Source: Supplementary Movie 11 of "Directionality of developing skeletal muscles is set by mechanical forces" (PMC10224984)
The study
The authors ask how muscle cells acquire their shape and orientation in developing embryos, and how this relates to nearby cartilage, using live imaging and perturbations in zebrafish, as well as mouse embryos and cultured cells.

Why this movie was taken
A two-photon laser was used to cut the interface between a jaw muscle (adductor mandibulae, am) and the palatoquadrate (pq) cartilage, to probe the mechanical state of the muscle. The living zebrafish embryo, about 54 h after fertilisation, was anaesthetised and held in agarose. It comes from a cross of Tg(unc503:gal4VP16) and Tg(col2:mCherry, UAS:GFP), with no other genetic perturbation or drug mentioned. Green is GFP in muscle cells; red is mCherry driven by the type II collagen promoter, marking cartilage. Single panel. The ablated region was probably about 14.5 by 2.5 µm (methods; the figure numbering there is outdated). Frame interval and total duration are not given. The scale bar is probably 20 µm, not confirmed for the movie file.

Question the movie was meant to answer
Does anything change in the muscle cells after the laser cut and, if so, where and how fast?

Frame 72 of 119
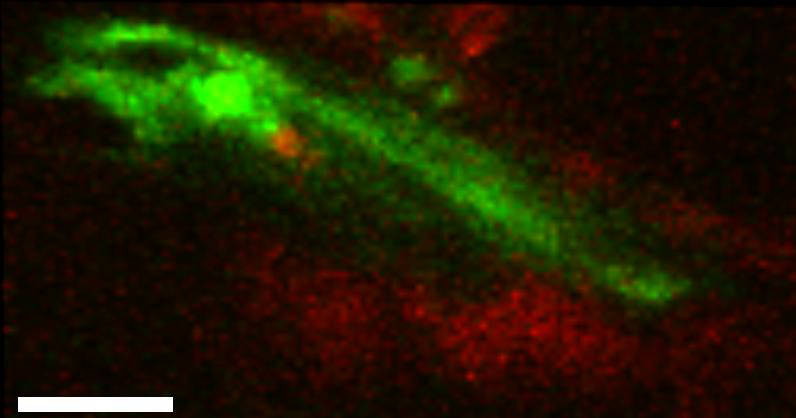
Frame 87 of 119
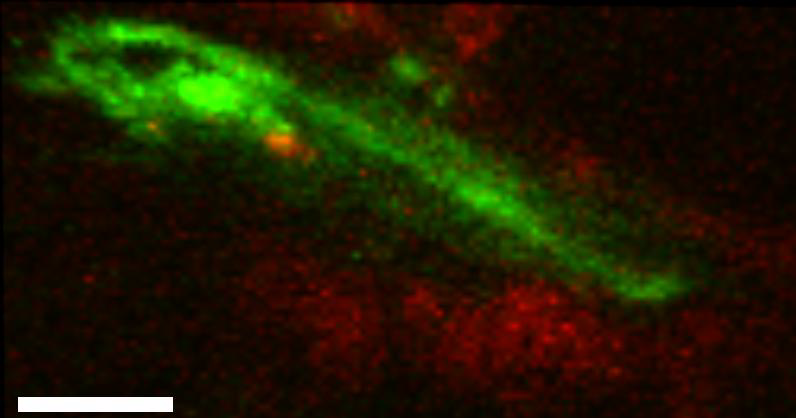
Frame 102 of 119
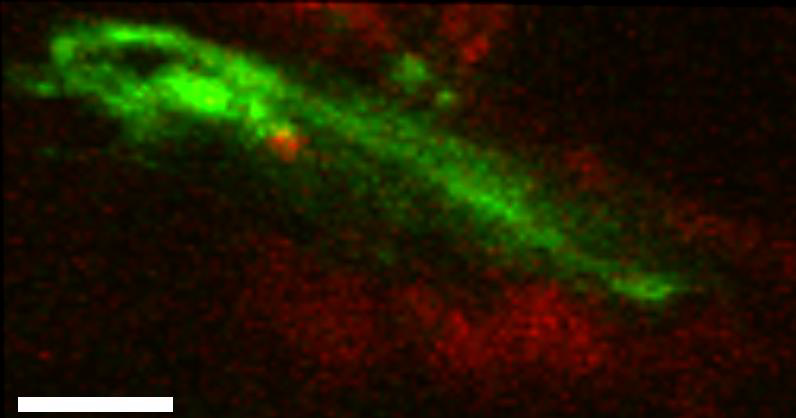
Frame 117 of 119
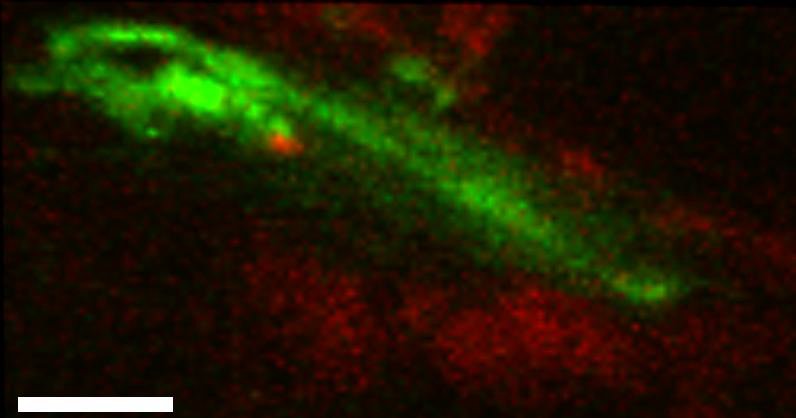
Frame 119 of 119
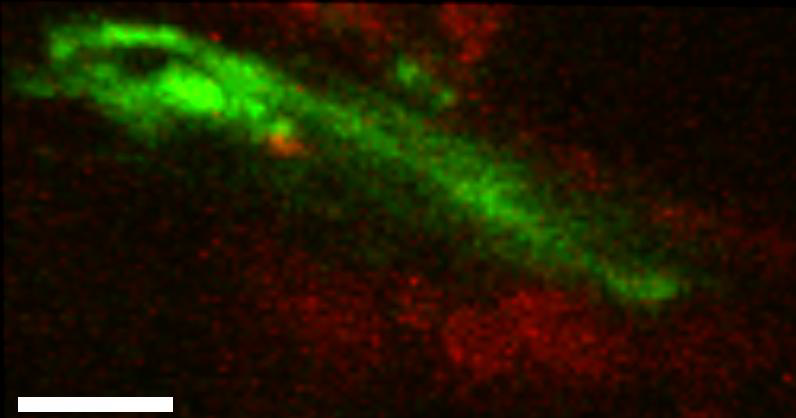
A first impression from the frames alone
The body re-elongates, along a new axis, once the damaged end stops moving. Seen: the body is round while the end is still sliding (about frames 47-68). It lengthens into an oval as the end comes to rest (about frames 75-102), while the body itself creeps on toward the far anchor. The oval's axis is shallower than that of the original strand and roughly follows the line from the stalled end to the far anchor. Inference: the damaged end may have regained a hold on the neighbouring muscle or matrix, giving the cell two anchors again and a partly elongated, reoriented shape. This would be a within-movie test of the idea that anchorage sets muscle cell shape and orientation. Passive squeezing between neighbours, or nuclear shape recovery, would look similar.

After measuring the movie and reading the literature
Cut muscle cell rounds, then becomes oval again
In the one cell filmed, after a laser frees one end of a jaw muscle cell its bright body rounds up and then, mostly as and after the freed end stops moving, becomes a narrow oval along a shallower line; why it does so cannot be told from this movie.

Not tested: why the shape changes. There is one cell (1 of 1), one view, and no second cut, z-stack, or marker for membrane, nucleus or adhesion. The two other movies opened cannot repeat it.

Seen: after the cut, the cell springs back and its bright body rounds to an aspect ratio near 1.05, then becomes an oval of about 2. Three thresholds agree, and so does a version without temporal smoothing. A control strand tip keeps its shape.

Order: the freed end stalls at frame 70.5 to 75.5, depending on the fit. Unsigned aspect ratio turns earlier, near frame 58, and I first took that as evidence against a new hold. A further test narrows this. The early turn is partly the body shortening through round, with its long axis pointing the other way. Measured along the final axis, about 80% of the elongation comes at or after the stall; along the end-to-body line it starts at frames 65.5 to 77. The first reader's sequence is therefore broadly right, though some elongation precedes the stall at two of three thresholds. The body narrows (6.5 to 3.8 µm) more than it lengthens (6.3 to about 7.8 µm).

Cause: a regained hold fits the still end and the gap that grows from 10.0 to 13.3 µm. Against it, the oval lies about 15 degrees off the end-to-body line, and drag or spent recoil would stop the end too. I had favoured squeezing by neighbours, but that test failed: the body narrows equally on both sides while flanking signal falls. Alignment with adjacent strands remains (+14 to +19 against +14 to +18 degrees). The core also dims in unsaturated red bleed-through, 81 to 63.5, so sinking out of view or loss of GFP must be taken seriously.

I put passive drawing-out with a dragging end at 40%, optical tilt or overlap 25%, a regained hold 20%, and nuclear recovery or contracture 15%. These are judgements.

The source shows 0 to 3.15 s and plots tip distance to 8 s; text, movie list, review file, Supplementary Information and Reporting Summary searches do not mention the later shape. The nearest paper I opened shows detached zebrafish fibres reattaching over hours to days (PMC6858319). What is left as new is a seconds-long shape sequence in one cell, cause open.

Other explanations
1. Damaged end regains a hold, giving two anchors (first reader). About 20%. For: end still while body creeps; gap grows; about 80% of signed elongation at or after stall; elongation along the end-body line starts near the stall (65.5-77 vs 70.5-75.5). Against: oval is about 15 deg off the end-body line; some elongation precedes the stall; a stop also follows from drag, wedging or spent recoil. Adhesion untested.

2. Tilt, sinking out of plane, or overlap in a single view. About 25%. For: red bleed-through of the core dims 81 to 63.5 with a flat ring; area falls about 27%; saturated fraction in a fixed disk falls 0.97 to 0.67; neighbours merge at low threshold. Against: AR agrees across thresholds; neighbour dims only 14% and the control tip keeps its shape; summed green within 60 px falls only about 10%, though saturation hides loss. GFP loss or bleaching could also dim the core. Not closable without z.

3. Nucleus recovering its shape, or wound contracture that relaxes. About 15%. For: about 7 µm body fits a nucleus; uncut am nuclei look elongated (by eye); nano-lesions can trigger contraction in flies. Against: body keeps moving toward the anchor, with no relaxation back; no marker.

Squeezing between neighbours: kept only as a part of the alignment story; its direct test was negative.

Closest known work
Nearest: PMC6858319 (opened): detached, hyper-contracted fibres in lama2-mutant zebrafish extend processes and reattach to matrix (17 of 22 surviving fibres). Same idea as a regained hold; differs in being trunk, mutant, hours to days, with reattachment seen directly. Left as new here: only that one cut wild-type jaw muscle cell rounds and becomes oval within about 20 s, cause unknown.
PMC10224984 (source, opened): same movie, tip recoil only.
PMC5399620 (opened): laser-severed fly myotubes recoil within 1 s; small lesions can cause Ca2+ rise and contraction; no re-elongation in passages read.
PMC12045603 (opened): fly muscles retract and round when tendon cells fail; ectopic reattachment only speculated.
PMC4096842 (opened): muscle detachment in tsp4b-deficient zebrafish; no seconds-scale shape sequence in passages read.
Nuclear-shape searches: listings only, nothing opened.

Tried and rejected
Own earlier claim that the timing contradicts a new hold: withdrawn. Unsigned AR does turn before the stall, but signed elongation is mostly at or after it. Own earlier claim of squeezing by neighbours: direct test negative, narrowing symmetric and flanking signal falling. Threshold or smoothing artefact as whole cause of the AR rise: rejected. Lateral drift: rejected. Bleaching alone: neighbour dims 14%, does not explain threshold-independent AR. Upper-right punctum as control: too noisy (AR SD 0.9). Breakpoints of signed elongation vary by up to 19 frames with threshold and window, so onset order cannot be fixed finely. Movie 12 and Movie 10 as tests: wrong time scale, or uncut.

